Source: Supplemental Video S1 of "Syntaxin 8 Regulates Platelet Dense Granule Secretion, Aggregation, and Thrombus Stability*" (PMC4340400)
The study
The authors compare wild-type mice with mice lacking STX8 (Stx8−/−), testing platelet granule secretion, aggregation, and thrombus formation in flow chambers and in living animals.

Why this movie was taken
It belongs to the in vivo thrombosis experiments. In an anaesthetised mouse, the right carotid artery was exposed and filter paper soaked in 15% ferric chloride was placed on its outer wall for 3 min. The injury site was then filmed by time-lapse fluorescence microscopy; whole experiments lasted 20 min. Platelets were labelled by intravenous Dylight 488-conjugated anti-GPIbβ antibody, so bright signal is labelled platelets at the injury site. Single greyscale panel. Whether this animal is wild-type or Stx8−/− is not stated for this file. No clock or scale bar is visible in the first and last frames; the frame interval, the part of the experiment shown and the flow direction in the image are not known.

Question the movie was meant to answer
How does the platelet thrombus behave under blood flow over time, and does any of its material move or detach; if so, where and how often?

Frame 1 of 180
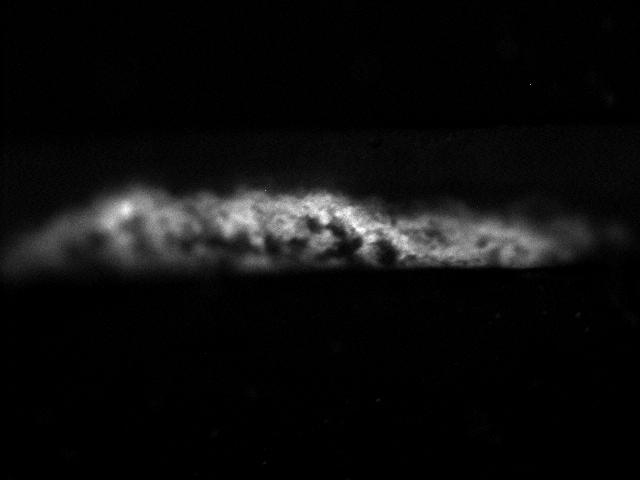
Labelled platelets have already built a large thrombus in the injured carotid artery, so the movie opens on an established clot. Ferric chloride driven through the vessel wall damages the endothelium. In arteries generally, platelets are then captured from fast flow by GPIb binding von Willebrand factor, are activated by collagen and thrombin, and join to one another through integrin αIIbβ3 and fibrinogen. Activated platelets also release granules, and the ADP from dense granules recruits newcomers and keeps αIIbβ3 active. That release needs SNARE-driven membrane fusion, the step in which STX8 is being tested. Poor secretion would be expected to leave a loosely held thrombus that blood drag can reshape or break, but this animal's genotype is not given.

The anti-GPIbβ signal forms a long mound, stretched along what is probably the vessel axis. Its straight, sharp edge probably lies against the wall, and its ragged, hazy edge probably faces the lumen, where a faint glow may come from circulating labelled platelets. Platelet packing looks uneven: dense ridges border dark pockets that could be gaps, trapped red cells or fibrin, or regions the antibody reached poorly. One frame cannot show whether the mass is growing, sliding or shedding.

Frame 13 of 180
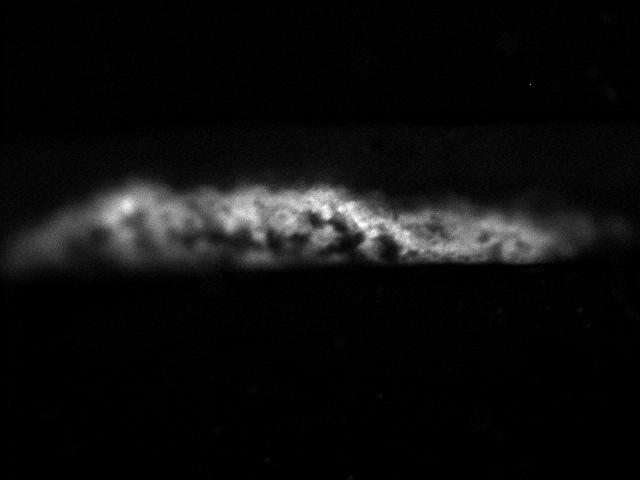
The thrombus holds together over this interval, with no visible growth, internal slippage or loss of a fragment. Its dense platelet ridges and dark pockets keep their shapes and their spacing, right out to the ragged edge that probably faces the lumen. The platelet-to-platelet and platelet-to-wall bonds are therefore withstanding whatever drag the blood exerts here, probably through αIIbβ3–fibrinogen bridges and perhaps fibrin, neither of which is labelled.

The clot does shift slightly sideways to the vessel axis, but its straight edge and the faint specks in the surrounding tissue shift with it, so the artery is moving as a whole rather than the thrombus sliding on its wall. Around frame 5 the platelet texture briefly smears lengthwise, then returns unchanged. That fits movement during the exposure, probably from breathing or the arterial pulse, rather than platelets streaming away. Single platelets joining or leaving could still go unseen.

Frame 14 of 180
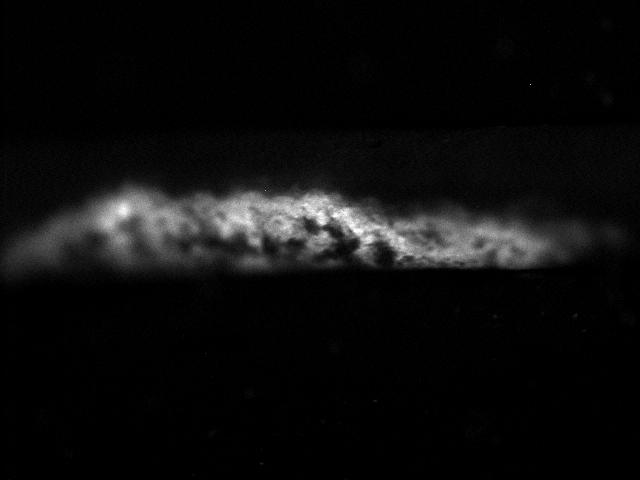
The thrombus stays intact over this single step: no platelets are visibly gained, no fragment is lost, and there is no slip along the wall. The artery has moved sideways and slightly lengthwise, and the dense platelet ridges, the dark pockets between them, the straight wall-side edge and the specks in the surrounding tissue all shift together by nearly the same amount. A clot sliding on its bed would have left those specks behind, so breathing or the pulse is probably moving the whole vessel. The platelet texture looks finer in the middle and softer toward one end, which fits a small change of focus rather than repacking.

Beyond the ragged edge, a faint glow ends at a straight border roughly parallel to the clotted wall. This is probably the rest of the lumen with labelled platelets in the blood, which would mean the clot fills only part of the vessel. Whether that blood is flowing cannot be judged here.

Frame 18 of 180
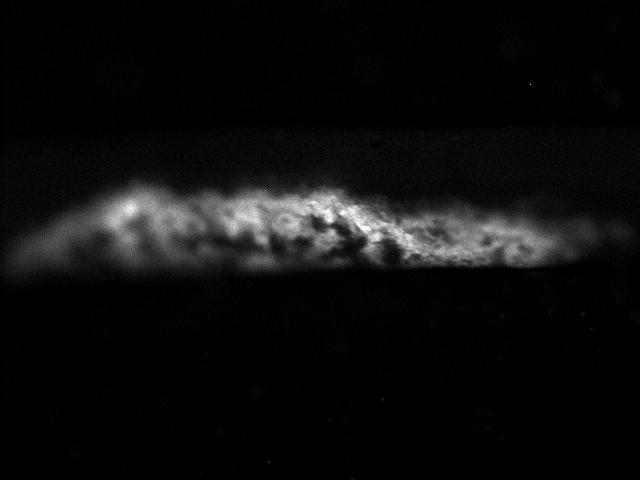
The thrombus still behaves as one firmly anchored body, with no visible growth, fragment loss or slip along the wall. The dense oblique platelet ridge and the dark pockets beneath it move lengthwise, ease partly back, then move further, keeping their shapes and spacing. Specks in the surrounding tissue make the same small excursions, so the injured artery is being rocked along its axis, probably by breathing or the pulse. A clot creeping downstream would instead move relative to its surroundings.

By the end, the ridge and the fringe facing the lumen look finely streaked lengthwise. Because the ridge and pockets persist, motion during the exposure is likelier than platelets peeling away, though the loss of single platelets from the fringe cannot be excluded. One pinpoint at that fringe is not a captured platelet: it stays fixed in the image while the clot moves beneath it, so it belongs to the camera.

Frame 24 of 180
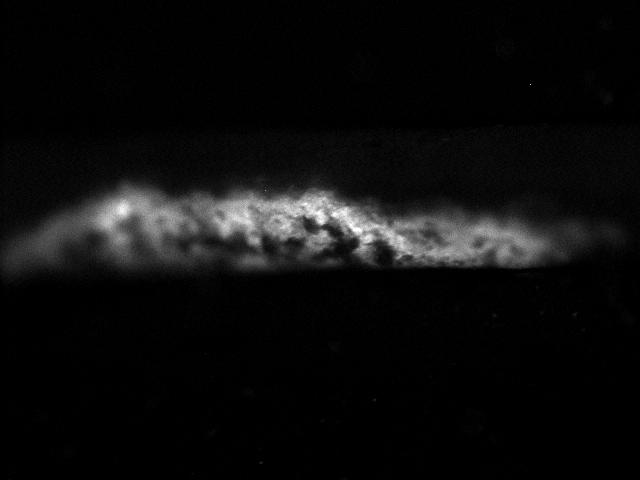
The bulk of the thrombus remains firmly attached and keeps its shape, with no visible growth, lost fragment or slip along the wall. Its dense platelet ridge and dark pockets end up displaced lengthwise, and specks in the surrounding tissue move by almost the same distance, so the artery has again carried the clot with it.

Around frames 20–21, and more weakly at 23, the pockets smear obliquely and seem partly filled, as if platelets were streaming through the mass. However, the same pockets reappear between these episodes and are sharp again by the end. The tissue specks fade and return too, which points to vessel movement during the exposure plus some focus drift, probably driven by breathing or the pulse.

This recovery strengthens the earlier view that the streaking was not platelets peeling away. The one local change is on the crest of the thick shoulder, where a rounded hump becomes a small nub by 22–24, on the side toward the thick end. A loose platelet cluster may be tilting there, though clearer focus could also sharpen an existing bump.

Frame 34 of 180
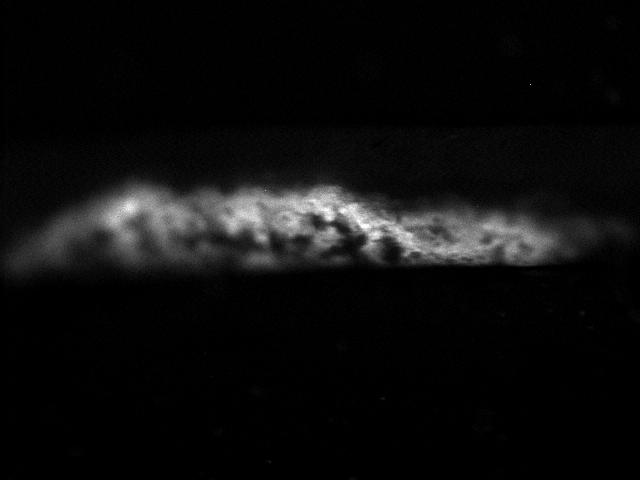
The thrombus is mostly in a quiet, stable phase: no fragment leaves and the core does not slip along the wall. For most of the interval the artery barely moves, giving the clearest view so far of the packing. The dark pockets beneath the oblique platelet ridge keep their outlines, so newly arriving platelets are not visibly filling them. Nor do the pockets narrow, as they might if platelet actomyosin were compacting the mass quickly.

The luminal surface is less still. A small nub on the crest of the thick shoulder stands out through about frame 30 and then softens, partly because the vessel moves again near the end and the image blurs. At the thin end, the faint tail of platelet signal is already roughly a fifth weaker than at the start, while the nearby tissue has not dimmed to match. Loosely held platelets may be leaving that tail gradually, although a local depth change could contribute. Near the end, the ridge and pockets shift lengthwise with the tissue specks, by about the same distance, so adhesion to the injured wall is holding.

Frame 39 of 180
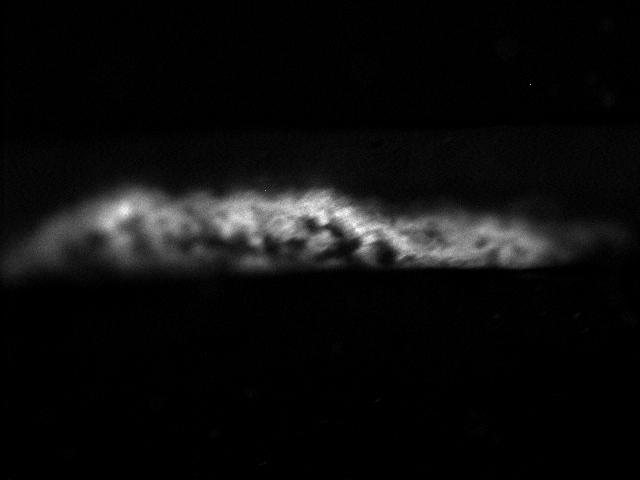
The thrombus stays anchored and keeps its internal architecture, with no visible fragment loss, growth or slip. The pockets beneath the oblique platelet ridge blur at frames 35 and 37, regain their outlines at 36 and 38, and are still recognisable at 39 despite fine oblique streaking. Platelets that had truly rearranged would not be expected to return to the same packing each time.

The last frame gives the strongest evidence so far about the streaks: specks in the tissue outside the artery are also drawn into short oblique lines, in nearly the same direction as those in the clot, and have shifted by a similar distance. Blood drag on the thrombus cannot explain that shared motion, so the vessel and its surroundings moved during the exposure, probably with breathing or the pulse. The near-alternation may reflect how frame timing samples that rhythm. Adhesion and cohesion therefore still hold, while turnover of single platelets at the luminal fringe stays unresolved.

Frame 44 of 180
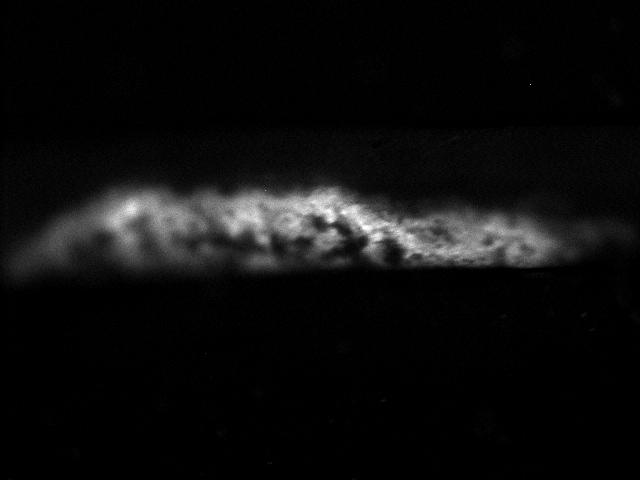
The core of the thrombus stays anchored, but the cap of its thick shoulder shifts and flattens, the first movement of platelet material relative to the clot itself. At frame 40 the shoulder still has a peaked crest; by 44 the peak has gone, and a broader, rounded crest reaches further toward the thick end. The ridge and pockets keep their places within the clot over the same frames, so this is not the vessel carrying everything along. Blood drag is probably pushing a loosely bound surface layer over a firmer core. No fragment is seen leaving, so most of this material may simply have spread along the surface.

The oblique streaking at frame 39 clears by frame 40, and the same dark pockets return beneath the platelet ridge. A brief lengthwise smear at frame 42, when the tissue specks also fade, clears just as fully. By the end, clot and specks have moved lengthwise by about the same distance, probably with breathing or the pulse.

The sharper moments resolve the ridge into fine grains, probably small platelet clusters, which show no visible creep over these few frames.

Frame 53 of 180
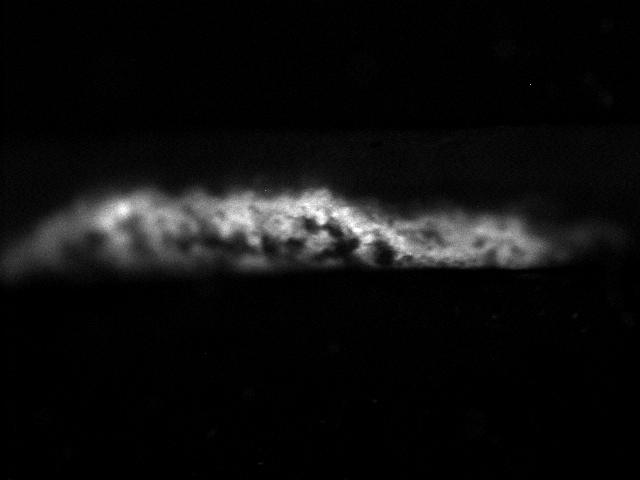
The thrombus core is still anchored, while its two ends go on changing slowly. On the thick shoulder the crest stays flattened and its outer flank begins to fill out. At the thin end, a gap in the luminal corner becomes shallower and the corner firmer, while the hazy tail beyond it weakens. Platelets may be shifting along the surface or being exchanged there; no fragment is seen travelling.

Between frames 45 and 46 the whole scene, surroundings included, brightens by about 7% in a single step. Illumination or detection must have changed, so this is not a burst of platelet capture, and the faint tissue specks that emerge cannot be taken as evidence of a depth change.

The platelet ridge and the pockets beneath it move lengthwise by frame 49, return by 50–51, and are displaced the same way again at 53. Specks in the tissue end up shifted by about the same distance, so the artery is rocking back and forth. The pockets smear at frame 50 but recover by 51 without repacking. A core yielding to blood drag should creep cumulatively relative to that tissue, and it does not.

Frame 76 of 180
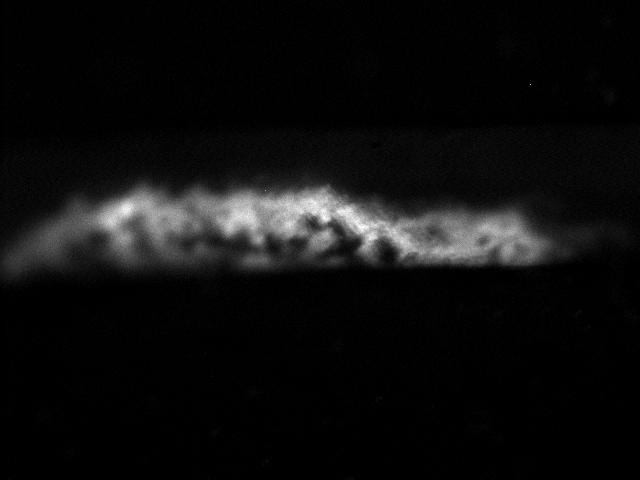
A loosely held platelet cluster builds up on the outer flank of the thick shoulder, while the core of the thrombus stays anchored. A low swelling there at frames 56–60 becomes a distinct knob, set off by a notch, by 68–76, and from about 72 it edges toward the thick end. A second point rises on the shoulder's crest by about 68–72 and drifts the same way. Tissue specks and the ridge do not share these movements, and the contours persist as sharpness comes and goes, so tilt or depth alone is unlikely. Blood drag is probably gathering or lifting weakly bridged platelets, which suggests that flow runs toward the thick end.

At the thin end the luminal corner grows higher and squarer, while the hazy tail beyond it loses about a third of its signal. Platelets may be joining the corner as others leave the tail. The ring-like pocket there is not new; it was already present when the movie opened.

The oblique ridge and the large pockets beneath it keep their arrangement, neither filling nor closing, which argues against rapid recruitment into them or fast contraction of the core.

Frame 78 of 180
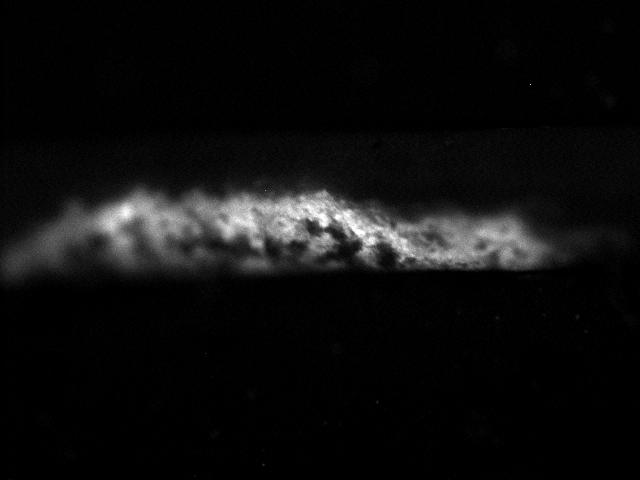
The thrombus core stays anchored and cohesive, with no visible fragment loss or slip, and the platelet packing along its oblique ridge is resolved again. The fine grains lost at frame 76 reappear by 78, and the pockets beneath the ridge regain crisp, unfilled outlines in the same arrangement. Specks in the surrounding tissue sharpen at the same time, from smears drawn out lengthwise at 77 to points at 78, and move by almost the same small distance as the ridge. The artery therefore probably came to rest during the exposure and nearer to focus, so the earlier softness was not platelets loosening there.

The platelet knob on the outer flank of the thick shoulder survives this refocusing, which supports a real cluster over a depth effect. It also sits slightly further toward the thick end relative to the core, so its slow lean continues. The ring-like pocket at the thin end merely looks less distinct as focus changes.

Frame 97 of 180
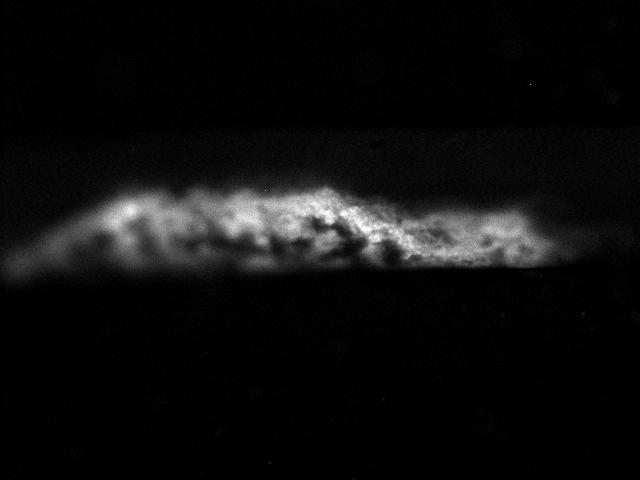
The thrombus sheds a small piece from its thick end, the first detachment visible in this movie. The flank knob leans steadily toward the thick end and stands tallest at frame 86, projecting by about a fifth of the clot's thickness. At 87 it collapses and spreads beyond the flank; at 88–89 a dim haze lies further toward and along the thick end, and by 91 it has gone. The flank is left as a smooth slope about one-eighth lower than before. Probably the few αIIbβ3 bridges at the cluster's base stretched and gave way over several frames, so blood carried the platelets off, downstream being probably toward the thick end. Focus cannot explain it, because the slope stays low when the ridge is crisp again at 93–94.

Just before, between 82 and 84, the small point on the shoulder's crest also disappears; whether it broke off or folded flat cannot be seen.

The oblique ridge and its pockets keep their arrangement, neither filling nor closing. They blur at 87, recover by 94 and end up shifted with the tissue specks, so the firmly attached core is unaffected by the loss at its surface.

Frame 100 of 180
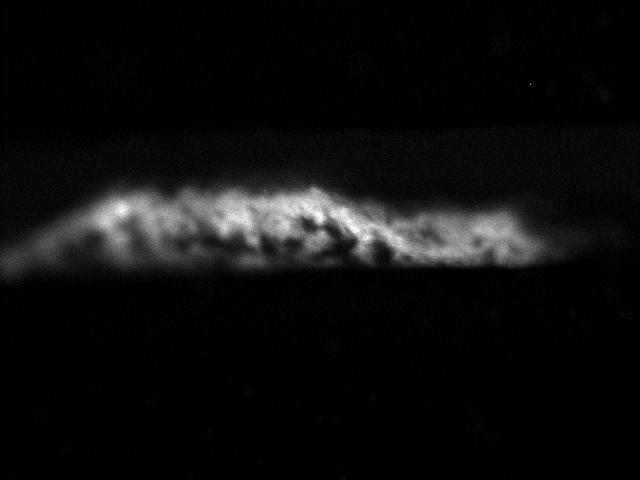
The thrombus stays anchored and cohesive over these few frames, with no visible growth, fragment loss or slip along the wall. Its platelet ridge and the pockets beneath it are drawn into oblique streaks at frame 98. The pockets are clear again by 99 in the same arrangement, so the packing was not disturbed. By 100 the core of the clot has moved lengthwise by about the same distance as the tissue specks, so the artery is still carrying it, probably with breathing or the pulse. The specks fade as the ridge loses its fine grain, which points to a depth change rather than platelets loosening.

The outer flank of the thick shoulder remains a smooth, lowered slope, and nothing has refilled the place from which the knob was shed. New platelets are therefore not being captured quickly at that scar, perhaps because its surface is weakly activated or lies in the lee of the clot.

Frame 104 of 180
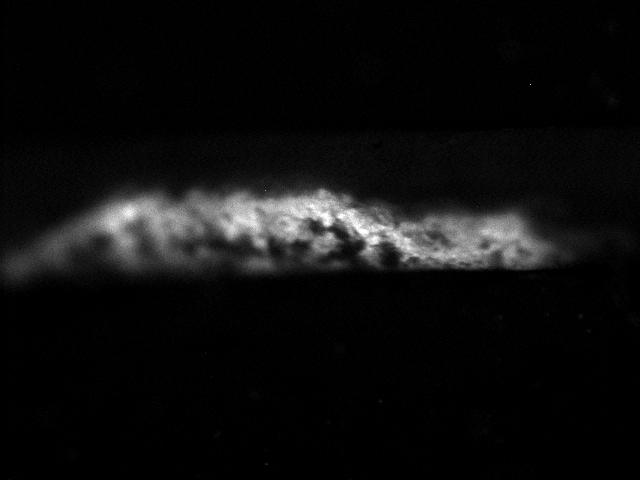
The thrombus core remains anchored and cohesive, with no fragment loss or slip along the wall, and a small platelet bead begins to rise from its luminal surface. At frame 102 the ridge grain is crisp and the slope beside its crest, facing the thin end, is smooth; by 104 a faint bump stands there. Because the earlier sharp view lacked it, better focus alone is unlikely. Blood drag may be lifting a loose flap of platelets, or a small cluster may have just been caught.

The platelets of the oblique ridge are blurred into fine oblique streaks at frame 101, as are the tissue specks. Grains and pockets are crisp at 102, softer at 103 and crisp again at 104, always in the same arrangement. Clot and specks finish displaced lengthwise by about the same distance, so the artery is still carrying the thrombus, probably with breathing or the pulse.

The sharper moments reveal a row of tiny gaps in the platelet layer along the wall at the thin end, and the elongated dark patch beside the ridge stands out again. Because both fade and return with focus, they are probably stable features of the packing, not fresh platelet loss. The thick shoulder keeps its smooth slope.

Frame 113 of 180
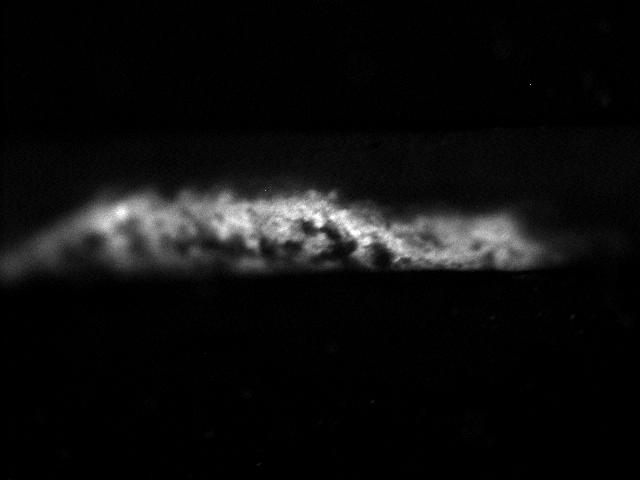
A small platelet bead rounds up on the luminal margin of the thrombus, beside the crest of the oblique ridge. The faint bump of frame 104 becomes a distinct bead by 106–107, and a gap opens on the slope beneath it where hazy platelet signal had lain. Platelets already on the slope were therefore probably peeled up and rolled together by blood drag, their base still held, probably by αIIbβ3 bridges. The bead also edges slightly toward the thick end by 113, the direction in which the earlier knob moved. A newly captured cluster is less likely but not excluded. Focus alone is unlikely, because the ridge was equally sharp at 102 without any bead. No release is seen.

The bead is smeared at 111, but those streaks clear by 113 with the pockets unfilled and in the same arrangement, so the packing has not been disturbed. Clot and tissue specks end up displaced lengthwise by about the same distance, so the vessel is still carrying its thrombus. The thick shoulder remains smooth, with no sign of further shedding there.

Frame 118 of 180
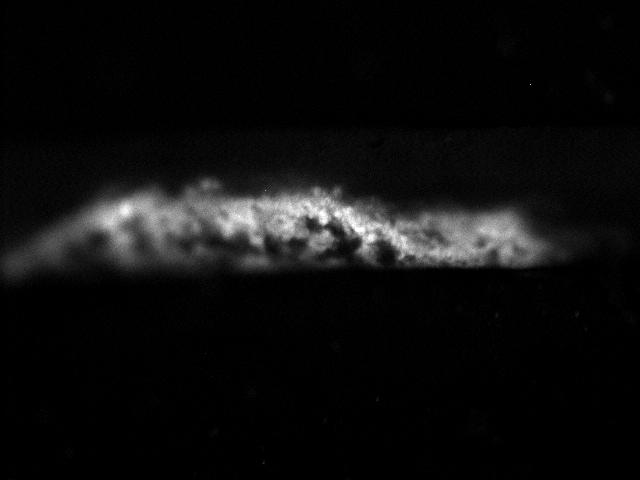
A small platelet cluster is now being pulled out of the thrombus into the lumen, the second large displacement of surface material after the knob lost from the thick end. It sits on the luminal margin between the thick shoulder and the oblique ridge. A low bump there at frame 113 rises into a knob by 115–116, then leans toward the thick end and spreads into a soft, flattened tuft by 118, having moved about a quarter of the clot's thickness in five frames. The margin it left drops to a lower, straighter edge. The tissue specks and the pockets beneath the ridge shift slightly the opposite way along the vessel, so vessel motion cannot explain it.

Blood drag is probably stretching a loosely bridged cluster, whose tethers or αIIbβ3–fibrinogen bonds yield gradually while the core holds. The lean repeats the direction taken by the shed knob, so local flow probably runs toward the thick end, although eddies over a bumpy clot remain possible. Dim signal still links the tuft to the margin, so it has not visibly detached. The bead beside the ridge crest stays close to its place, and the pockets remain open and unchanged.

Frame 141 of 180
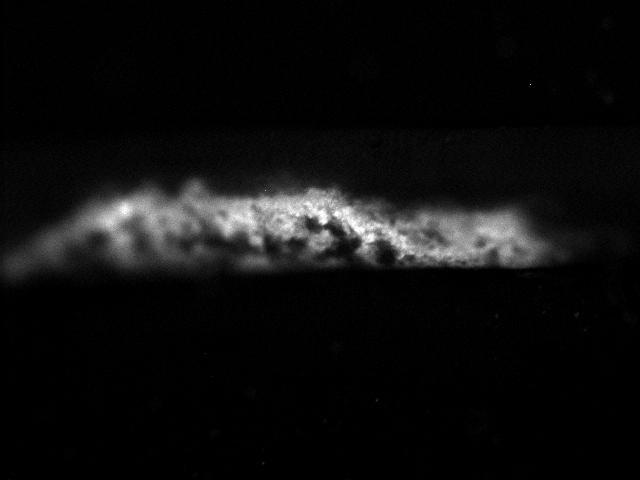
The thrombus has kept the platelet cluster that was being pulled from it, so that episode ends in remodelling, not embolization. The soft tuft at frame 118 shifts further toward the thick end by about 126 and comes to rest on a low bump that already stood beside the shoulder, forming a rounded knob with a narrow notch beyond it. It then holds nearly the same place to 141. The cluster can be followed from frame to frame throughout, so loss and replacement by another cluster is unlikely. Tissue specks and pockets finish almost where they began, so the cluster has moved relative to the core. Blood drag probably bent or rolled it until its tethers tightened, or it formed new αIIbβ3–fibrinogen bonds with its neighbour.

The core stays anchored: oblique streaks at 122 and 124 clear, and the pockets return unfilled in the same arrangement. Both crest bumps are still there at 141, lower and softer but not lost. A faint haze on the thick-end side of the crest brightens slightly, and could be loosely held platelets or out-of-focus clot.

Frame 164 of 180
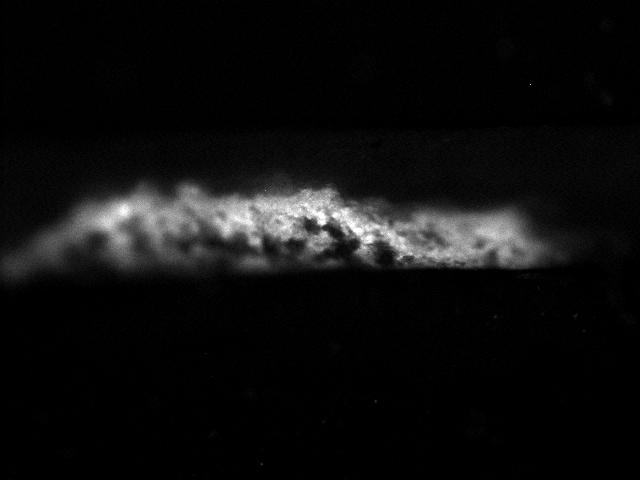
The thrombus is settling and not visibly shedding: the pulled-out platelet cluster stays attached through frame 164 and bends a little further toward the thick end. Between 141 and 164 its rounded tip becomes lower and broader and moves several times farther than the tissue specks, so this slow lean is not just vessel motion. Blood drag is probably still pressing a deformable cluster against the shoulder, while platelet–platelet bonds hold its base. A slight change in depth could contribute to the softer outline.

The core remains anchored. Smears at 154 and 156 clear by 160, and the pockets beneath the ridge return open and in the same arrangement. The crest bumps remain, with the bead drifting slightly toward the thick end.

The luminal margin between the knob and the crest now stands slightly higher, and so does the margin of the thinner part, while the haze beside the crest brightens by about a fifth and looks more dome-like. Slow platelet capture along this surface would explain all three, though out-of-focus clot rising into view could contribute.

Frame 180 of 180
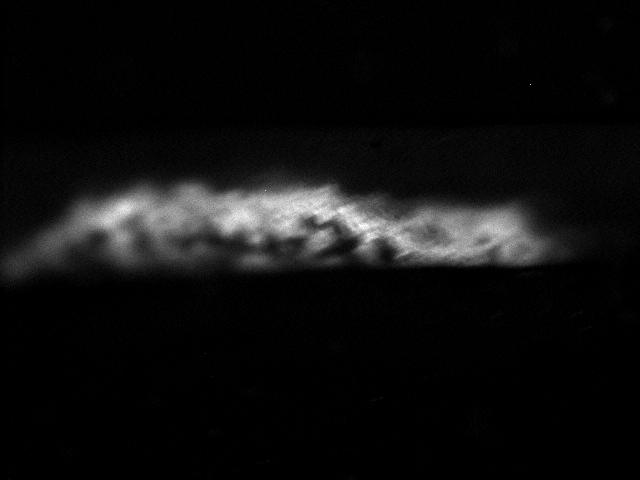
The thrombus ends the movie anchored and partly occupying what is probably the lumen, with no visible fragment loss or slip along the wall. Its luminal margin between the pulled-out cluster and the crest has thickened very slightly, so some slow platelet capture is possible, but nothing like rapid growth. The cluster stays attached beside the thick shoulder and has almost stopped leaning, so its bonds now nearly balance blood drag. On the outer flank a low step of platelets has crept toward the thick end, but the place from which the earlier knob was shed remains low. The crest bumps and the pockets beneath the ridge keep their arrangement through 177. At 180 the platelet texture is drawn into oblique streaks, but the tissue specks are drawn out the same way, so this is again vessel movement during the exposure and not platelets streaming off.

Across the movie, then, a firmly held core carries a deformable luminal surface that creeps toward the thick end, probably downstream. One knob leaned and was shed (72–90), one cluster was pulled out but kept (113–126), and the tail at the thin end faded while its corner filled. This mixture alone cannot identify the genotype.

